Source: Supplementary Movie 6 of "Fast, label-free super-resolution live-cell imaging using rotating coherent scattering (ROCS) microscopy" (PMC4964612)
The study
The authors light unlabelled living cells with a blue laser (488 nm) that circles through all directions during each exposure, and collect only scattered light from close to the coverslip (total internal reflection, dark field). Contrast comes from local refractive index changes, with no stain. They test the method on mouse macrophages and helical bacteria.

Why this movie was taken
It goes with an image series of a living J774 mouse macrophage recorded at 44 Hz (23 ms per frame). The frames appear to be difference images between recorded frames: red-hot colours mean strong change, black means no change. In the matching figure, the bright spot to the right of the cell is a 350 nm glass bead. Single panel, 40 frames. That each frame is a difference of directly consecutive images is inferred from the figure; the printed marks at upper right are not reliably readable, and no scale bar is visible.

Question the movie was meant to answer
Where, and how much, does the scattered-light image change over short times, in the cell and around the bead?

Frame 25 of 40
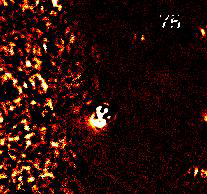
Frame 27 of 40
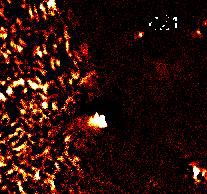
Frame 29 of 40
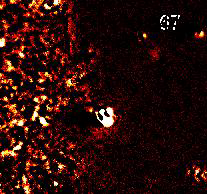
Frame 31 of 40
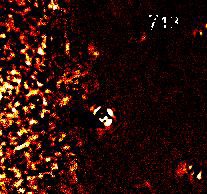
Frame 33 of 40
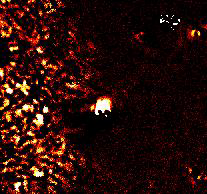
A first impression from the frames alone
A standing marginal process widens within half a second and then its two edges brighten by turns, with no tip advance. Seen: parallel slanted streaks return at one place (frames 24, 31, 33, 37, 38), become one straight line nearer the bead in frame 39, then an inner fork in frame 40. The earlier undifferenced measurement recorded in the notes gives about 1.7-fold widening on the inner side, with the tip in place. Inference: a second fold may zip onto the first, a thin sheet may settle onto the glass, or the process may twist so that a flattened face enters the evanescent layer. Actin growth normally covers only nanometres per 23 ms step, so settling or tilting of existing membrane is easier to reconcile with the speed than new assembly. Sideways remodelling beside a bead without extension could be an early handling step, but nothing seen links it to the bead.

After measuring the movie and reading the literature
A macrophage edge bar widens into two rails
At the edge of one live mouse macrophage, one bright bar (1 of 1 followed in detail) roughly doubled in width within half a second and then showed two bright rails, while its tip stayed put; what the bar is and why it changed are untested.

What is missing comes first. To say what this process is, one would need membrane and actin labels, a height readout, actin inhibition and many bead-free processes in several cells. None is in these files. The cause is untested, and the claim covers one process in one cell.

What is seen is solid in part. The difference movie cannot show width, but Supplementary Movie 7 proves to be its undifferenced source. There, one oblique bar about 0.34 um wide is steady for some 20 frames. From frames 22-24 it broadens on the side away from the bead, to about 0.64 um by frames 31-41, 1.9-fold. At fixed brightness levels the tip moves no more than about 40 nm. From about frame 38 two rails with a dark gap are clear, and they last until about frame 61. Bead movement and brightness do not follow the change; static spots and background are flat.

Several measurements narrow this. Fixed strips show no valley in frames 28-37, so an early two-rail state rests on fits and the eye. The two-ridge fit was sometimes favoured before the event too. The upper margin brightens at the same time, so the event may belong to a wider change. A relative tip measure recedes because the base brightens. The focus fit failed.

Edges brightening by turns is not confirmed as a lasting feature. The ridge strips rise together. Flanks alternate in three frames only, equal to a half-pixel rocking of about 35 nm, partly shared by a static spot and distant rows, so jitter is possible.

I favour an existing fold or paired bundle opening or tilting near the glass (about 50%). A flat face settling into the lit layer, edges then standing out, is the main rival (about 27%). Zipping is disfavoured because fitted ridges part before they merge. Scattering contrast brightens edges and stretches spacing, so this series cannot decide.

Repeats are thin. Of ten detector hits inspected, one convinced: Movie 3 frames 253-259, same cell, no bead evident alongside. Raw flags were 79/11891 in Movie 3, 6/1288 in Movie 2 and 4/4247 in the fixed cell, but these overlap and many are doubtful.

The source paper reports fast reorganisation in general; Figure 4 stops before the event. The nearest paper, 100 Hz ROCS on the same cell type, reports fast lateral filopodia motion; fibroblast work shows slow zipper-like fusion. What remains new is one measured case of known, lively edge behaviour.

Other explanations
1) A flat face settling or twisting into the lit layer, its edges later standing out, with little lateral motion (about 27%). For: signal rises 1.6-fold; widening precedes the clear valley; upper margin brightens together. Against: outer ridge nearly constant in the first 10 frames; fitted separation grows on. No height data.
2) A second fold or bundle zips onto the first (about 8%). Against: fitted ridges part before they merge; merging comes only around frames 60-120. Early separations near the resolution limit weaken this test.
3) New actin assembly (about 5%). Against: apparent ~1.2 um/s between frames 23 and 28 exceeds ordinary assembly speed (established knowledge); this is a fitted, apparent speed.
4) Chance interference or cortex speckle without shape change (about 7%). For: speckle is lively everywhere and 9 of 10 inspected detector hits were unconvincing. Against: the state lasts tens of frames.
5) Bead glare, focus or illumination (about 3%). Against: static spots and background flat, bead uncorrelated. The intended focus fit on a static spot failed, so focus is tested only by summed brightness. Jitter is a live rival for frames 38-40.
6) Early bead handling: not supported by anything measured, but not testable with one process; the first reader also noted no link.

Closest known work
Nearest: PMC8975811 (100 Hz ROCS 2022; opened, passages): same method, J774 cells; fast lateral filopodia tip motion, cortex reorganisation, backflow to 5 um/s. Left as new: only one measured case of a bar widening into two rails with a fixed tip, absent from the passages I read.
PMC4964612 (source; opened): same recording, general fast reorganisation, no such event described.
PMC7296148 (actin bundle mechanics; opened, passages): zipper-like bundle fusion in fibroblasts over seconds; related geometry, opposite direction, slower.
PMC8355319 (lattice light-sheet macropinosomes; opened, passages): macrophage ruffles curve and collide; known fold behaviour, different method.
PMC8960877 (twisting filopodia; abstract only): a lead for the twist rival.

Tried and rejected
Sustained alternation: ridge strips co-vary; only 3 frames alternate. Bead coupling: none. Row-locked jitter: same-row interior does not follow the process (r = -0.04), but interior halves agree poorly (-0.04 to 0.25), so this control is insensitive; the injected 0.5 px shift was recovered as 0.51. Static-spot width as focus monitor: fit failed. Half-maximum tip: recedes because the base brightens, replaced by fixed levels. Single-Gaussian width: unstable in frames 43-49 (10.3 to 7.8 px) while half-height width stays 9.5-10 px. Split detector: first run crashed; rerun recovers the known event at frames 17-29, but 9 of the 10 hits inspected are unconvincing, windows overlap, and sampling differs between movies, so live-fixed rates are not a formal comparison.

